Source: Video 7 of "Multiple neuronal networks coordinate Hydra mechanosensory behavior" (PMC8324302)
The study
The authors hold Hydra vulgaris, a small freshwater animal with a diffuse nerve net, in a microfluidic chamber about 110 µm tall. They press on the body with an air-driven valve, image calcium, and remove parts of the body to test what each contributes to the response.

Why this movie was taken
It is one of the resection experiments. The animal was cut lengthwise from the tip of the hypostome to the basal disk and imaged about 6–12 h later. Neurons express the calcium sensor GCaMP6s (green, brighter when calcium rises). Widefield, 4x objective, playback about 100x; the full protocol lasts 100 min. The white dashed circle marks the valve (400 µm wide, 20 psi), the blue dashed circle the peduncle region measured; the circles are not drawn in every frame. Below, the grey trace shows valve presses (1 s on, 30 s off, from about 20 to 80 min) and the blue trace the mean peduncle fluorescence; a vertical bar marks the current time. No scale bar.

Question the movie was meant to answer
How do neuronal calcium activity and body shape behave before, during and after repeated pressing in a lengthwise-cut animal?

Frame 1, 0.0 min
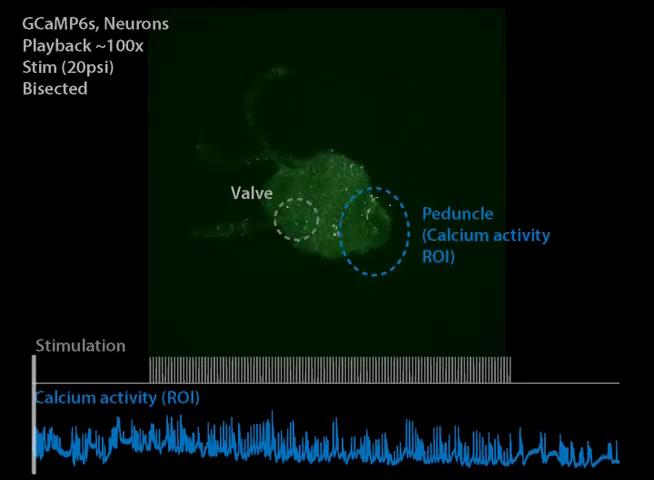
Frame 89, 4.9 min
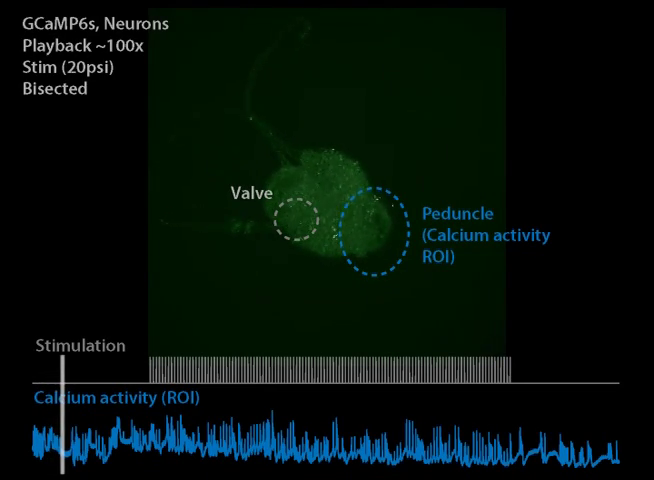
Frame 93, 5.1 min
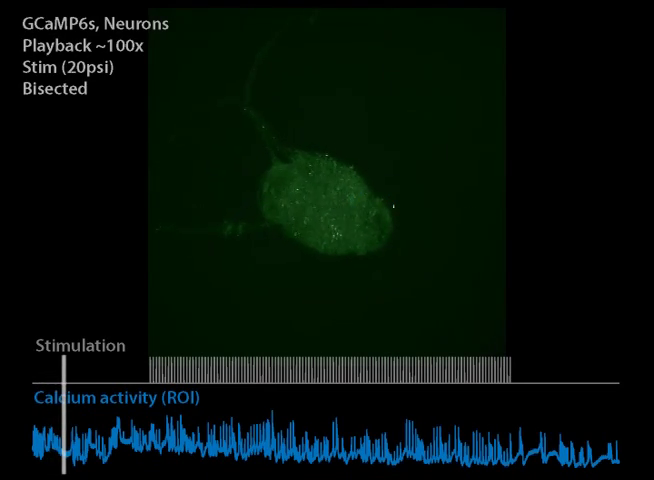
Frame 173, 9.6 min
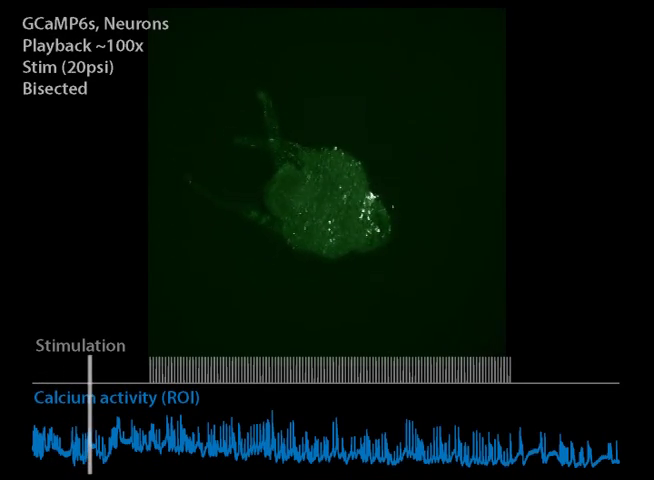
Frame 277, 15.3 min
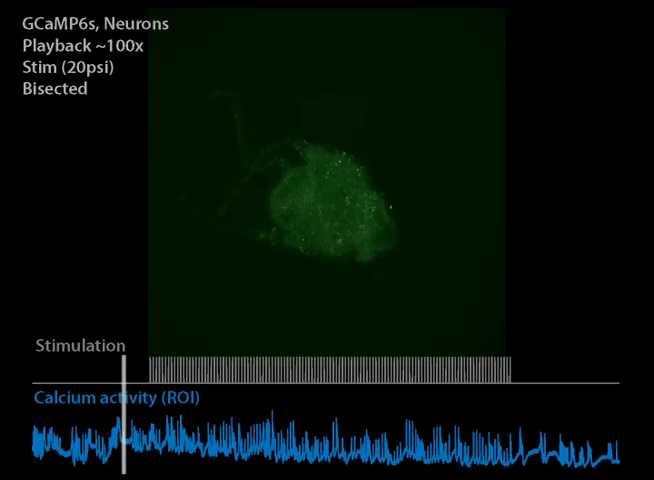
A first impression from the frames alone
Touch seems to retime the intrinsic rhythm instead of adding firing to it. Peduncle neurons are lit in about 40-45% of frames before pressing and about 35% during it, although pulses become locked to presses. Between presses only about a quarter of frames are lit, below the unstimulated level. This is what would be expected if each press resets a shared pacemaker and the evoked pulse delays the next spontaneous one. It differs from an evoked response simply summed onto ongoing activity. The unpressed cut animal also declines with time, so part of the drop between presses may be slow decline.

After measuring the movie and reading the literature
Touch clock-reset not needed; foot firing declines
In a lengthwise-cut Hydra pressed every half minute, nerve firing in the foot region follows the presses, but the lower firing between presses can be explained by a slow quieting of the animal, so a touch-driven reset of an internal clock is not shown, although a mild delay cannot be ruled out.

The test that would decide this, a phase-response curve, cannot be run here: frames are 13.3 s apart, trace pixels 10.2 s, and pulses within a burst 3-4 s. The conclusion is therefore indirect.

Hydra's peduncle neurons fire together in contraction pulses, singly or in bursts. The first reader saw pulses follow presses without more frames being lit, and only a quarter lit between presses, and proposed that each press resets a pacemaker.

The numbers are partly right. Lit fraction was 0.46 in the first 20 min, 0.33 during pressing and 0.27 between presses. Locking at 31.16 s appears by permutation in 3 of 3 pressed animals and 0 of 2 unpressed ones, but a stricter period scan passes in only 1 of 3. The paper's own rasters show locking clearly.

The deficit depends on the baseline. The first 5 min are unusually active (0.78); an unpressed cut animal shows the same early excess, whole and headless animals do not. Without those minutes, activity runs from 0.35 to 0.21, midpoint 0.28, equal to the between-press 0.27. The match holds in 3 of 3 pressed animals. With those minutes the midpoint is 0.335 and a deficit remains. Scaling by the unpressed cut animal also predicts about 0.35.

In simulations with the same sampling, addition predicts 0.28-0.29 between presses; full reset predicts 0.08-0.19 and is rejected in 2 of 3 animals. Reset limited to quiet gaps predicts 0.17-0.23 and is disfavoured, not excluded (P 0.03-0.14). Against addition, it overpredicts the cut animal's total (0.36-0.37, observed 0.33), fits badly with a longer glow, and underpredicts the headless total. The drawn trace rises from 0.66 to 0.76 with pressing, but the intervals overlap. I withdraw an earlier argument from active-run counts, since evoked pulses can merge with neighbours.

The source paper, the nearest result I opened, reports the locking, contraction intervals shortened towards 31 s and more single-pulse contractions. By eye its rasters show a 1-3 s pause after a press, and at 25 psi denser firing afterwards. It does not, in what I read, test reset against addition. Fig 3-supp 4, the non-stimulated control, was left unopened at the call limit; its legend reports no significant change from 0-20 to 20-40 min, which does not help the decline argument. Earlier work found evoked contraction survives when spontaneous bursts are blocked.

What is seen: press-locked firing and a falling background in single animals. What is inferred: that the two simply add. A resetting pacemaker is not needed here; a mild delay remains possible, and the published raw traces could decide.

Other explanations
1. Full reset of burst timing by each press: far level 0.08-0.19 vs 0.27 observed in the cut animal; rejected in 2 of 3 animals, not in headless. Likelihood 0.03.
2. Partial reset, only when pressed in a quiet gap: P(far>=observed) 0.03-0.14 cut, 0.007-0.08 whole, 0.15-0.27 headless. For: the cut animal's total is no higher than addition predicts. Against: totals in whole (P 0-0.06) and headless (P 0-0.007). Likelihood 0.2.
3. Short refractory pause after an evoked pulse: by eye, published rasters show few dots for about 1-3 s after the press. Below the resolution here; probably real on its own scale, not counted. As the main cause of the between-press level 0.05.
4. Bleaching or focus drift: spot amplitude falls over time; the pre-to-post fall is present at all 3 thresholds (0.41 to 0.22, 0.35 to 0.20, 0.29 to 0.15), which argues against a single-threshold effect but does not exclude bleaching. As the main cause 0.07. It would not support a reset either.

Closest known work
Nearest: PMC8324302 (source; opened): same preparation; reports press-locked pulses, shorter contraction intervals and more single pulses. Left over here: only the comparison of between-press firing with a declining baseline, which gives no clear deficit.
PMC3882753 (opened): innexin-2 peduncle neurons as burst pacemaker; antibody reduces spontaneous bursts but not pinch-evoked contraction. Same neurons; no repeated pressing or phase analysis.
PMC10770230 (opened): review; rhythmic potentials change with external input; no touch phase response in passages read.
PMC7452734 (opened): contraction bursts under osmolarity and temperature; nothing on touch reset in passages found.
PMC3206948 (abstract only): pacemaker interactions in box jellyfish.
Passano and McCullough 1962-65 and Rushforth were not read; they may have tested this.

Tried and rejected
Phase-response curve from the drawn trace: not possible at 10.2 s per pixel. Absolute press phase from comb and time bar: peak bin differs between movies, so the empirical fold peak was used; this inflates near-far contrast, in data and simulations alike. First trace extraction contaminated by the printed label, redone with it masked. Slow baseline periodogram: no consistent period, even unpressed. Active-run counts (4.07 per 10 min during pressing, 3.33 before, 4.38 after): withdrawn as evidence against reset, because 10 s columns can merge evoked pulses with neighbouring activity. One script returned no output, rewritten. Simulated burst length varied 15-40 s; response probabilities (0.8, 0.6, 0.3) and the 4 s glow were assumed.

